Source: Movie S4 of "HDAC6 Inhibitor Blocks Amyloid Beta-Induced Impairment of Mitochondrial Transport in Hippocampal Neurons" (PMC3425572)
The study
The authors culture primary hippocampal neurons from embryonic day 18 rats in microfluidic chambers that separate cell bodies from axons. They test how amyloid beta (Aβ 1–42) and Tubastatin A (TBA), an inhibitor of the tubulin deacetylase HDAC6, affect axonal mitochondria.

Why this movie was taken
It is one of four matching movies (control, TBA, Aβ, Aβ plus TBA) and shows the combined treatment: Aβ (2 µM) for 24 h, then TBA (5 µM) for 3 h. Neurons were transfected with pDsRed2-Mito after 7 days in culture, so mitochondria of transfected cells appear red; nothing else is labelled. Single panel, live imaging focused on axons in a chamber microgroove. One image about every 1 s for about 2 min; printed clock (min:s) runs from 00:00.000 to 02:03.811. Scale bar 10 µm. Which end of the frame faces the cell body is not marked in the movie, so anterograde and retrograde directions are unsure.

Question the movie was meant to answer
In axons given both Aβ and TBA, which mitochondria move, if any, in which directions and how fast?

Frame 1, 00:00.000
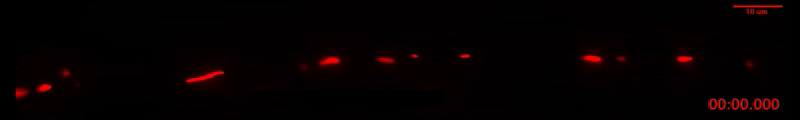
The axon keeps mitochondria along its distant stretches, where they make ATP and buffer calcium far from the cell body. From other work, kinesin-1 carries them toward plus ends and dynein toward minus ends along microtubules, coupled through Miro and TRAK adaptors, while anchors such as syntaphilin hold many in place (PMC10011603). Axonal microtubules point plus-end outward, so motor choice sets direction. HDAC6 removes acetyl groups from α-tubulin and from other substrates such as peroxiredoxin 1 (PMC5330132). More acetylated tubulin is thought to favour motor binding in cells, but acetylation alone does not change kinesin-1 velocity or run length in vitro (PMC3411631). This axon had 24 h of Aβ, which impairs mitochondrial transport in other studies (PMC3561411), then 3 h of TBA; the movie asks whether its mitochondria move.

DsRed2-Mito shows about a dozen separate signals strung along a roughly 150 µm stretch, probably in one axon, though the unlabelled membrane leaves that unproven. Most are puncta or short rods of about 1–4 µm. One slender signal reaches roughly 8 µm; if it is a single organelle, Aβ has not reduced every mitochondrion to fragments. The gaps between them, some over 20 µm, are open track on which any transport should be easy to see. Fainter puncta may be small or out of focus. A single frame cannot separate docked from moving mitochondria, and the soma's side is unknown.

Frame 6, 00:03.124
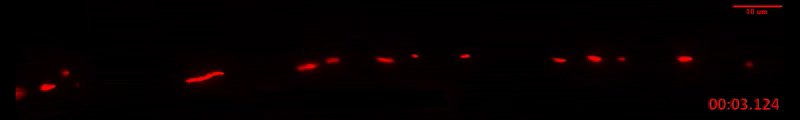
Mitochondrial transport is running in this Aβ-plus-TBA axon: two mitochondria pull away from stationary ones and travel the same way, toward the end that holds the long mitochondrion. The one next to the short rods in mid-axon covers about 4 µm at roughly 1.4 µm/s. The other, some 50 µm away, runs at about 2 µm/s or slightly more. These are typical motor speeds, so one motor type probably drives both, but kinesin and dynein cannot be told apart without the soma's side.

Each runner leaves a dimmer mitochondrion in place. The separated pair is longer in total than the initial spot, which favours overlapping organelles sliding past each other over fission, so the first note's count missed two. The mid-axon runner reaches a faint punctum, which becomes lost in its signal.

Most others hold position, probably anchored; one lying beyond the long mitochondrion shifts about 0.6 µm the opposite way, too little to call transport yet. Movement here does not by itself show TBA rescue.

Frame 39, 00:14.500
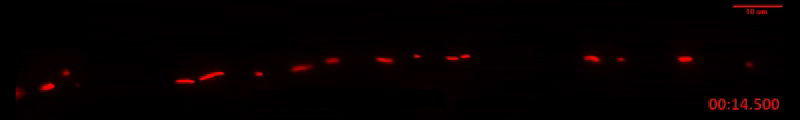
Transport in this Aβ-plus-TBA axon is still all one way, now with three movers. The fast runner keeps about 1.9 µm/s for some 22 µm and passes a stationary mitochondrion without slowing, so a docked organelle does not block the track.

The slower runner proves to be two mitochondria that left the docked one together: a bright punctum and a dim rod roughly 4 µm long. The docked site lost far more signal than the punctum carries, so the rod came from there too, and the faint punctum they met is too weak to be it. The punctum slides forward along the moving rod to its leading end, and both slow to about 0.3 µm/s. They then separate: the punctum resumes about 1.2 µm/s, while the rod springs back about 1 µm. That suggests motors pulling against an elastic tether, perhaps membrane contact plus a microtubule or actin anchor.

Between 13.5 and 14.5 s, the long mitochondrion gives up a piece nearly 4 µm long, leaving about 5 µm. Fission and separation of two overlapping organelles both fit, so its length is weak evidence against fragmentation.

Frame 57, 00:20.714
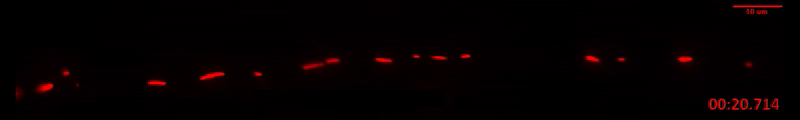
Transport in this Aβ-plus-TBA axon has become stop-and-go. The piece released from the long mitochondrion runs 2.3 µm in the first second, then slows to about 1.6, 1.4 and 0.4 µm/s and parks about 6 µm away, in a stretch with no labelled neighbour. Its length barely changes. Gradual braking fits motors detaching or an anchor engaging, possibly syntaphilin or a local calcium rise acting on Miro, neither of which is labelled.

The fast runner, by position, waits about 5 s beside a small mitochondrion, then jumps nearly 3 µm onward the same way within a second, so pausing is reversible. The slower runner, the punctum ahead of the dim rod, barely moves.

The dim rod goes the opposite way in uneven steps, about 2 µm in all, until it abuts its neighbour. This brings it back nearly to the docked mitochondrion it left at the start, so recoil of a tether between them could explain it; the slow, uneven steps would also fit weak opposing motors or a pull from elsewhere.

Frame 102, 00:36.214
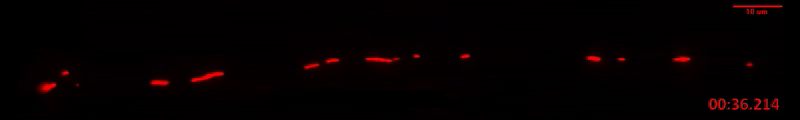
Transport in this Aβ-plus-TBA axon now clearly runs both ways. Both paused runners restart toward the long mitochondrion's end: the fast one at about 1.8 µm/s, the slower one at about 1.1. Meanwhile a dim, small mitochondrion emerges beyond the dim rod's neighbour and travels the opposite way at about 1.4 µm/s, so kinesin and dynein are probably both working here, though which drives which direction is unknown.

The fast runner passes a stationary punctum, then slows and stops overlapping a docked rod. The opposing mitochondrion enters the same overlap and probably reappears beyond it by 36 s, suggesting that opposite traffic can pass. The slower runner disappears into the long mitochondrion, which later extends about 2 µm at its leading end; overlap or transient fusion would fit.

The dim rod is now roughly 1 µm shorter, so its earlier backward movement may partly have been this small mitochondrion sliding along it, not the whole rod.

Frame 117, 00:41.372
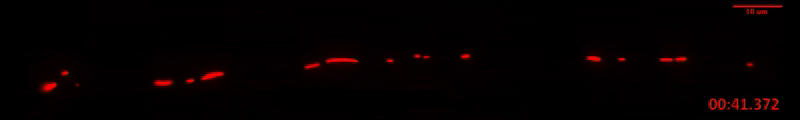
Transport in this Aβ-plus-TBA axon continues both ways, with more traffic toward the long mitochondrion's end. The small opposing mitochondrion keeps about 1.2 µm/s and emerges beyond a stationary punctum, supporting my guess that it had crossed the crowded overlap. That overlap now breaks up: a bright rod stretches from about 3 to 4.6 µm, probably as organelles slide apart, then leaves at 1.5–2 µm/s and meets the next mitochondrion. Only a punctum stays behind, so the docked rod probably left too, released from its anchor or towed by the runner; which one is the punctum is unclear. The final contact could be overlap or fusion.

The long mitochondrion's extension separates as a small mitochondrion and parks just ahead. It is probably the slower runner, which favours passage over lasting fusion. Near the far end, a mitochondrion slides about 2 µm the same way off a rod; the pair's greater total length favours overlap over fission.

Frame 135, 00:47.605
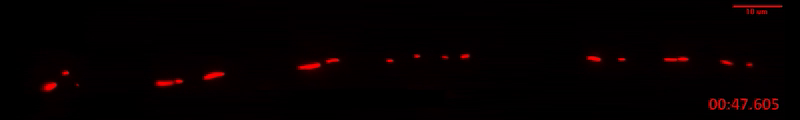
Docked mitochondria still let transport through in this Aβ-plus-TBA axon. The bright rod released from the crowded overlap slides off the first docked mitochondrion at about 1.6–2 µm/s, leaving it in place and similar in length. It then covers the second, slows to roughly 1 µm/s and begins to protrude beyond it. This favours overlapping passage over the fusion I left open.

A new mitochondrion enters at the far end, travelling the same way, toward the long mitochondrion's end. It passes a stationary punctum at 1.2–1.9 µm/s and covers about 3.5 µm in the final second, perhaps as resistance at the contact is released.

The probable slower runner creeps 2 µm the same way, gaining speed until it abuts a docked rod and stops. The small opposing mitochondrion speeds up to 1.3 µm/s, then pauses in an unlabelled gap, so contact is not required for stopping. Near the far end, the recently separated mitochondrion retreats about 0.8 µm to its partner, consistent with a tether or opposing motors.

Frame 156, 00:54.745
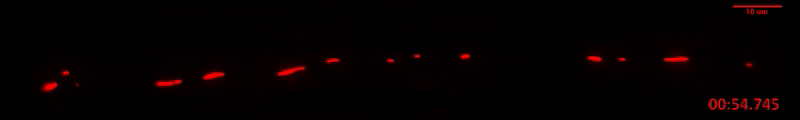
Transport in this Aβ-plus-TBA axon now carries a docked mitochondrion away with the traffic. Where the bright rod had covered the second docked mitochondrion, a roughly 2 µm organelle slides out and pauses for about 2 s. Behind it a thicker one then surges 2–3 µm forward onto it within a second, uncovering a thin mitochondrion in its place. The chain then leaves at about 0.8–1.2 µm/s and nothing stays behind, so my picture of simple passage past the second mitochondrion was incomplete. Released anchoring or towing by membrane contact would fit, and fusion cannot be excluded.

The newcomer at the far end runs the same way at about 2.4–2.8 µm/s, the fastest sustained run so far, then brakes and stops within a docked pair. The small opposing mitochondrion restarts at about 1 µm/s, pauses, and joins its docked neighbour without yet emerging. Contacts thus seem to slow traffic from both directions, probably through anchors or crowding, though not every contact does.

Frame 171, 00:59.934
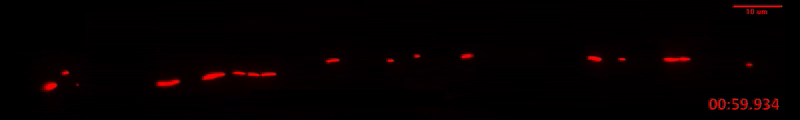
The three-mitochondrion chain in this Aβ-plus-TBA axon is loosening as its members travel, still toward the long mitochondrion's end. Its leading end holds 1.5–2 µm/s, while its trailing end starts near 0.6, climbs to about 1.8 and falls back to 1. The chain therefore spreads from about 5.5 to nearly 9 µm, and by 59.9 s three mitochondria, each about 2–3 µm long, are nearly separate. This argues against lasting fusion, which I had left open; overlap fits best, though late fission cannot be excluded. Contact may have helped pull the rear one up to speed, but front and rear now move at different rates, so each probably has its own motors.

The leader is within 2 µm of the next docked mitochondrion and has not slowed. Elsewhere, the opposing mitochondrion may be creeping out of its docked neighbour, which lengthens about 0.7 µm on that side. The newcomer's group near the far end spreads only about 0.6 µm, so the newcomer remains essentially stalled there.

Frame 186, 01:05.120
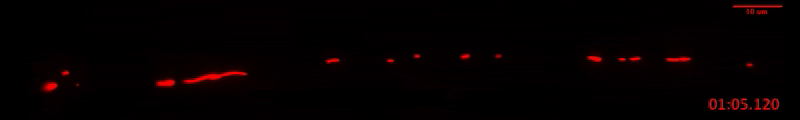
Contact sets mitochondria in motion as well as slowing them in this Aβ-plus-TBA axon. The chain's leader reaches the docked mitochondrion ahead and merges with its signal. The leading edge advances at about 0.5 µm/s, then 1.1, nearly 4 µm in all. It starts before the leader could have crossed, so the docked organelle itself probably shifts or stretches, although an organelle hidden beneath it is possible. The two followers keep a constant combined length of about 6 µm at roughly 1 µm/s, so they may be coupled, which weakens my case for independent motors. They then close in, making a continuous 13 µm train. That is close to the four lengths summed, so end-to-end contact suffices without fusion.

Both stalls elsewhere were temporary. The small opposing mitochondrion leaves its docked neighbour at 1.2–1.5 µm/s. Near the far end, the newcomer, or one of its partners, slides out, bursts to about 2.6 µm/s on separation, then slows near a punctum, as if a tether had released.

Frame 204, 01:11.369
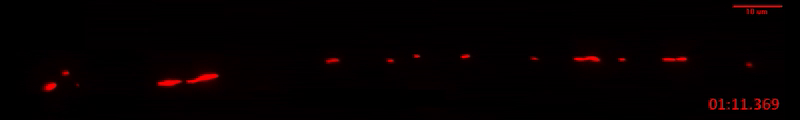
Docked mitochondria are acting as collection points in this Aβ-plus-TBA axon, stacking incoming organelles while other traffic gets through. The 13 µm train shortens to about 6.5 µm and thickens, mostly because its rear advances while its front barely moves, so followers slide alongside those ahead. The rear mitochondrion surges about 2.5 µm in a second, stays put for 3 s while a gap of roughly 1 µm opens ahead of it, then restarts at 1.4–1.7 µm/s and closes in. That gap argues against fusion there and shows that any coupling between the followers is not lasting. In the last second, the docked mitochondrion ahead lengthens by about 1 µm toward the train, perhaps as a front member joins it.

Near the far end, the newcomer (or its partner) passes the punctum, which stays, at 1.5–2.4 µm/s and overlaps a docked rod. After a brief hold, the rod extends 2–3 µm beyond, probably the newcomer emerging. The opposing mitochondrion continues toward it at about 1.2 µm/s, so bidirectional transport persists.

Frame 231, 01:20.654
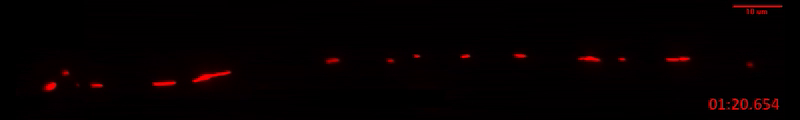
Opposite-moving mitochondria pass each other on open track in this Aβ-plus-TBA axon. The newcomer (or its partner) separates from the docked rod, meets the small opposing mitochondrion head-on at about 01:15.5, and emerges at roughly 2–2.7 µm/s, then moves unevenly at 0.5–1.6. The small one slows to roughly 0.6 µm/s after the crossing, then joins the docked rod. Each keeps its size and direction, which favours passage over rebound or lasting fusion, perhaps on separate microtubules.

The stack ahead of the train releases cargo too. Its protrusion toward the train retracts, and a mitochondrion about 2.8 µm long slides out the other side, runs at 2.1–2.4 µm/s, then brakes to about 0.4 and almost stops short of a faint punctum. The front member probably passed through, though the resident may have been displaced. The stack thins and lengthens about 1 µm the same way, perhaps another departure beginning.

The train as a whole meanwhile drifts 1.5–2 µm backward at nearly constant length. Its ends then separate by nearly 2 µm, mostly as the rear moves on backward, so a member is probably starting to slide in the opposite direction.

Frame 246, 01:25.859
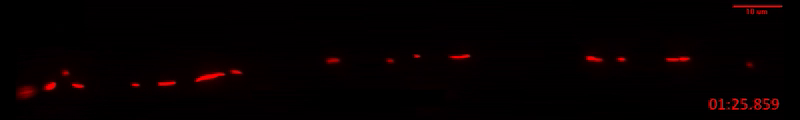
Transport in this Aβ-plus-TBA axon is now nearly balanced, with three mitochondria going each way. One opposing mover is the train's rear member: it slides back slowly, separates after about 4 s and reaches roughly 0.9 µm/s, confirming the reversal I suspected. As it came from a train moving the other way, both motor types may be on one organelle, although a hidden passenger is possible. The small opposing mitochondrion leaves its docked rod at about 1.5 µm/s and reaches the next punctum. A third, blurred by lying out of focus, enters from the long mitochondrion's end at roughly 1 µm/s, perhaps in another axon.

Toward that end, the stack sheds a second mitochondrion, which stalls about 2 s nearby, then reaches 1.3 µm/s. The first stays parked, then restarts abruptly at about 1.8 µm/s and covers the faint punctum. The newcomer runs at about 2.5 µm/s and emerges past a docked organelle at about 2.2, so contact hardly slows it there.

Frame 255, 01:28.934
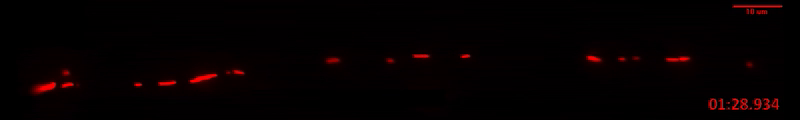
Opposing traffic in this Aβ-plus-TBA axon continues through contacts and gains a small member from inside the train. A dim punctum emerges behind the train at about 1 µm/s and nears the rear member, which has stalled after 0.5 µm. Hidden passengers therefore do exist, so both motor types on one organelle are no longer needed to explain the earlier reversal. The train's front meanwhile creeps about 1 µm toward the stack.

The small opposing mitochondrion slides off its punctum and continues at 0.8–1 µm/s. The newcomer separates from its docked organelle, which stays, and runs at about 1.8–2.7 µm/s onto the next punctum.

Toward the long mitochondrion's end, the second mitochondrion shed by the stack parks about 3.5 µm beyond it, on open track. The first uncovers the faint punctum, slows from about 1.3 to 0.9 µm/s, then stops roughly 1 µm short of a docked neighbour. The blurred mitochondrion meets that neighbour from the other side, sharpening as it comes into focus, so it probably belongs to this axon, contrary to my suggestion of another.

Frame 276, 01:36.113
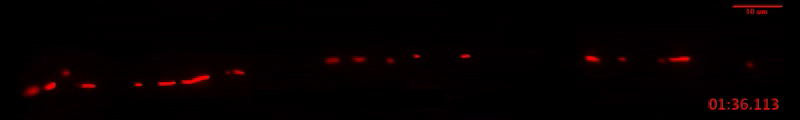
Opposite-moving mitochondria meet at a docked one in this Aβ-plus-TBA axon. The blurred mitochondrion and the first released one both overlap the docked organelle near the long mitochondrion's end for about 1–2 s, then one leaves on each side while it stays. One heads toward the train at about 1.4 µm/s and reaches the faint punctum; the other leaves at 1.5–2 µm/s, out of focus, and nearly stops. Passage is likelier, as each would keep its direction, but rebound is possible because the two look alike.

The train moves about 1.2 µm toward the stack, drifts back over 4 s, then jumps forward 1 µm, its length nearly constant. Its members thus seem temporarily coupled, with opposing motors or a tether pulling back.

The newcomer slides off one punctum and past the next at up to 2.3 µm/s, leaving both in place. The small opposing mitochondrion stalls on open track, then resumes at about 1.3 µm/s and reaches a docked pair. The rear member and dim punctum stay stalled.

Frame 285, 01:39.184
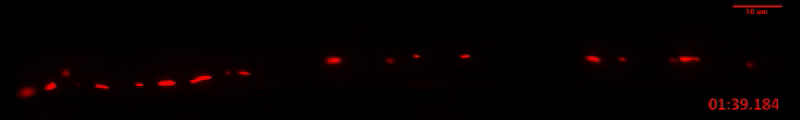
The train in this Aβ-plus-TBA axon releases its front mitochondrion, so its members' coupling was temporary. A member about 2.4 µm long separates from the train, crosses to the stack and slides completely over it at a steady 1.2–1.3 µm/s, making the stack thicker but no longer. The rest of the train stays nearly still. The newcomer does much the same elsewhere: it covers 2.7 µm in a second to reach a docked rod, then slides over it at about 1 µm/s. Contact slows one and not the other.

Opposing transport also continues. The mitochondrion heading for the train uncovers the stationary faint punctum but slows from about 1.3 to 0.5 µm/s on open track. The long-stalled rear member restarts with a 1 µm step, leaving its dim neighbour behind. Near the far end, the thinner member of the docked pair slides across its brighter partner and comes out on the other side, while the partner stays in place. The small opposing mitochondrion follows about 2 µm behind it the same way. A docked mitochondrion is thus released as traffic arrives; contact or towing could be the cause, but the timing may be coincidence.

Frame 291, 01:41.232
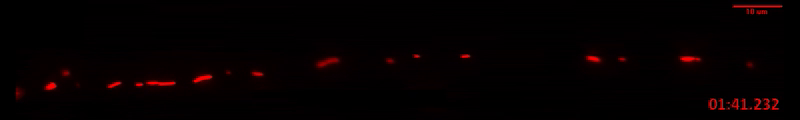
Mitochondria that covered docked ones in this Aβ-plus-TBA axon now begin to slide off, so those contacts only briefly slow transport. The stack keeps its trailing edge fixed while its other end extends about 0.9 µm, then 1.6 µm, in successive seconds and becomes thinner. This is probably the train's released member emerging, although a displaced resident would look similar. The newcomer's contact barely changes, then extends about 1.6 µm toward the long mitochondrion's end and dims, as expected if overlapping organelles are spreading apart.

Opposing transport also picks up. The mitochondrion heading for the train recovers from 0.5 to about 1 and then 1.5 µm/s, so its slowing on open track was reversible. The rear member runs at about 1.7 µm/s, then 1.1. Near the far end, the small opposing mitochondrion closes onto the docked pair, whose members hardly move, so it and the thin member were not rigidly coupled. The blurred mitochondrion restarts and is leaving the field.

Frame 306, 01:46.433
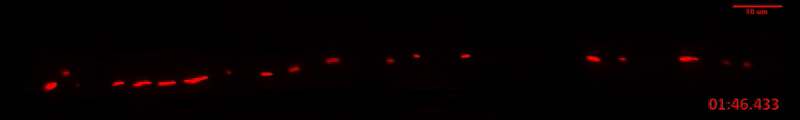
Oppositely moving mitochondria meet around a parked one in this Aβ-plus-TBA axon and probably pass each other. The stack releases a member about 2.5 µm long and keeps its resident. This member first overlaps the second mitochondrion the stack shed earlier, about 1.6 µm long and parked there for some 15 s; the mitochondrion heading for the train then arrives from the other side. Their signals merge for 1–2 s before separating quickly. The shorter, dimmer mover ends up on the long mitochondrion's side, as passage predicts, although rebound is not excluded. The other signal now looks about 4 µm long, probably because it still overlaps the parked organelle.

The newcomer leaves its docked partner in place, runs at about 1.7–1.9 µm/s, then slows and stops on open track. The rear member, after pausing about 3 s, restarts toward it at about 1.2 µm/s. Near the far end, a dim punctum slides off the docked pair at about 1.7 µm/s in the opposing direction, so the small opposing mitochondrion has probably passed. The thin member stays where it stopped, released from its old place but not carried further.

The train's front extends nearly 2 µm toward the stack, perhaps starting another release.

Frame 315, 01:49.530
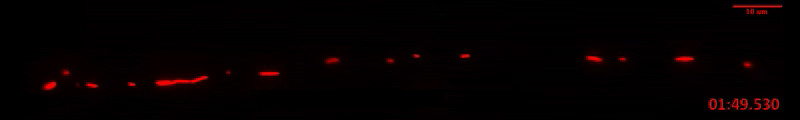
Opposing mitochondria keep passing through contacts in this Aβ-plus-TBA axon. The mitochondrion heading for the train slides off the parked one and over the stack's resident at 1.1–1.2 µm/s. The parked one, still about 1.5 µm long, keeps its size and brightness and has shifted only about 1 µm, which favours overlap over fusion or fission during the crossing. The member released from the stack continues the other way at 1.9–2 µm/s, then about 1.5 as it nears the faint punctum.

The train's front extends another 2 µm at about 0.6 µm/s while its rear edge stays put, closing the gap to the stack. Together they form a continuous chain about 11 µm long, probably of touching or overlapping organelles.

The newcomer restarts at about 1.4 µm/s and meets the rear member head-on. Their merged signal is shorter than their summed lengths, so they probably overlap; its last-second extension toward the long mitochondrion's end hints at passage. Near the far end, the small opposing mitochondrion runs at about 1.6 µm/s onto a stationary punctum.

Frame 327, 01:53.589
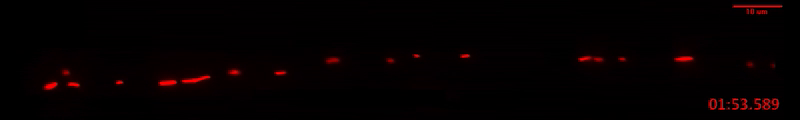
Meetings in this Aβ-plus-TBA axon resolve quickly, and traffic still runs both ways. The newcomer and rear member separate within a second, each probably past the other as suspected. The newcomer runs at about 1.2 µm/s, then 2 µm/s onto the dim punctum, while the rear member slows from 0.4 to nearly zero. The punctum had been jumping 1–1.6 µm back and forth, as if loosely tethered or pulled by opposing motors.

The chain breaks beside the train at once; the stack's extension then reaches the train again, and a gap opens between that extension and the stack. One organelle has therefore crossed to the train, now about 6 µm long: either the opposing mitochondrion emerging or the train's front member returning. The stack stays brighter than before the chain formed, so it probably kept the front member, which favours the first.

The parked mitochondrion moves 2.5 µm toward the long mitochondrion's end and stops, so it was not firmly anchored; the released member ahead covers the faint punctum at about 1 µm/s. Near the middle of the far half, a docked pair slides apart by about 1.5 µm. The small opposing mitochondrion leaves its punctum behind and nears the field's edge at about 1.2 µm/s.

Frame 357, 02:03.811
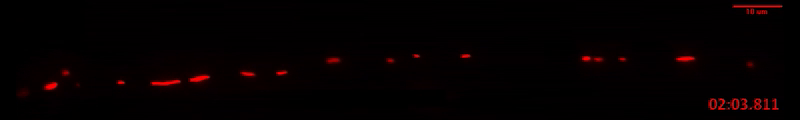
Bidirectional transport persists to the end of the recording in this Aβ-plus-TBA axon. Toward the long mitochondrion's end, the released member uncovers the faint punctum, overlaps the docked organelle and emerges beyond it out of focus, averaging about 1.7 µm/s over 4–5 s; it then leaves while the resident stays. The newcomer slides off the dim punctum at about 1.9 µm/s and joins the train.

A mitochondrion about 3 µm long soon leaves the train's rear in the opposing direction, mostly at 1.2–1.6 µm/s. It is as long and as bright as the opposing mitochondrion that entered the stack, and clearly brighter than the newcomer, so it is probably that organelle coming through, not a rebounding newcomer. The dim punctum shifts 2 µm to the train and is hidden there; a punctum shows at the train's rear again for about a second near the end, so it is probably held there, not carried off by the departing mitochondrion. The rear member moves about 1.5 µm and returns, as if tethered or pulled by opposing motors.

The stack stretches from about 4.3 to 6 µm, perhaps starting another release. Most other mitochondria stay docked. Sustained movement is clear, but one axon cannot credit TBA with it.

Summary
Motors carry mitochondria along this Aβ-plus-TBA axon, while docked ones form a stable backdrop; several puncta keep their places from 00:00 to 02:03. From other work, kinesin-1 and dynein drive such transport along microtubules, and anchors such as syntaphilin oppose it (PMC10011603). Transport was already running by 00:03, at first only toward the long mitochondrion's end. By 00:14 that mitochondrion had given up a piece, by fission or separation of overlapping organelles. From about 00:21–00:36, traffic ran both ways, so both motor types were probably active. Runners paused and restarted, and most slid over docked mitochondria that stayed in place. Contact sometimes set docked organelles moving: a chain formed by 00:55, grew into a 13 µm train by 01:05 and stacked up by 01:11. The train and the stack ahead of it later released members in both directions. Opposing mitochondria probably passed each other on open track around 01:15 and beside a parked one around 01:45. Movement continued to 02:03.

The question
The movie answers this partly. A mobile minority moves in both directions while most mitochondria stay docked at any moment. Runs toward the long mitochondrion's end are more frequent and often faster, typically 1–2 µm/s, with the newcomer sustaining about 2.4–2.8 (00:48–00:55) and covering over 110 µm in all. Opposing runs are mostly 1–1.7 µm/s (00:21–00:41, 01:20–02:03). Frames from 00:03 to 00:14 show the first runs, and 01:15 and 01:39–01:46 show two-way traffic. Anterograde and retrograde cannot be assigned, and overlaps make some identities, and so an exact moving fraction, uncertain. In the matching Aβ-only movie, the few movers halt often and the farthest nets only about 26 µm, while the control movie shows longer runs both ways. That agrees with more movement after TBA, but one axon per condition cannot show rescue; that needs many axons each.

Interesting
1. Docked mitochondria collect and release moving ones, as in the stack from 01:05 to 02:03. They may act as hubs where organelles exchange contents. I am confident of the gathering, but not of any exchange; a mitochondrion parked in a three-way meeting near 01:45 kept its size and brightness, which argues against lasting fusion there. Photoactivating matrix GFP in one mitochondrion would reveal transfer; super-resolution imaging would separate overlap from fusion.

2. Some mitochondria move abruptly on leaving contacts (01:05), and others drift back (00:14, 01:36, 02:03). This suggests tethers or opposing motors. In vitro, TRAK adaptors avoid a tug-of-war, whereas syntaphilin stalls both motors (PMC10011603), which leans toward tethers. Confidence is moderate, because hidden organelles could mimic backward movement. Faster imaging with labelled syntaphilin, after its knockdown or with dynein inhibited, would help.

3. Docked mitochondria seem to be set moving as others arrive, around 00:41, 00:55 and perhaps 01:37. Towing or local anchor release could explain this, so docking may be reversible through contact. Confidence is low to moderate, since a hidden organelle, swapped identity or coincidence is possible. Photoconverting docked mitochondria before a runner arrives would show which one leaves.

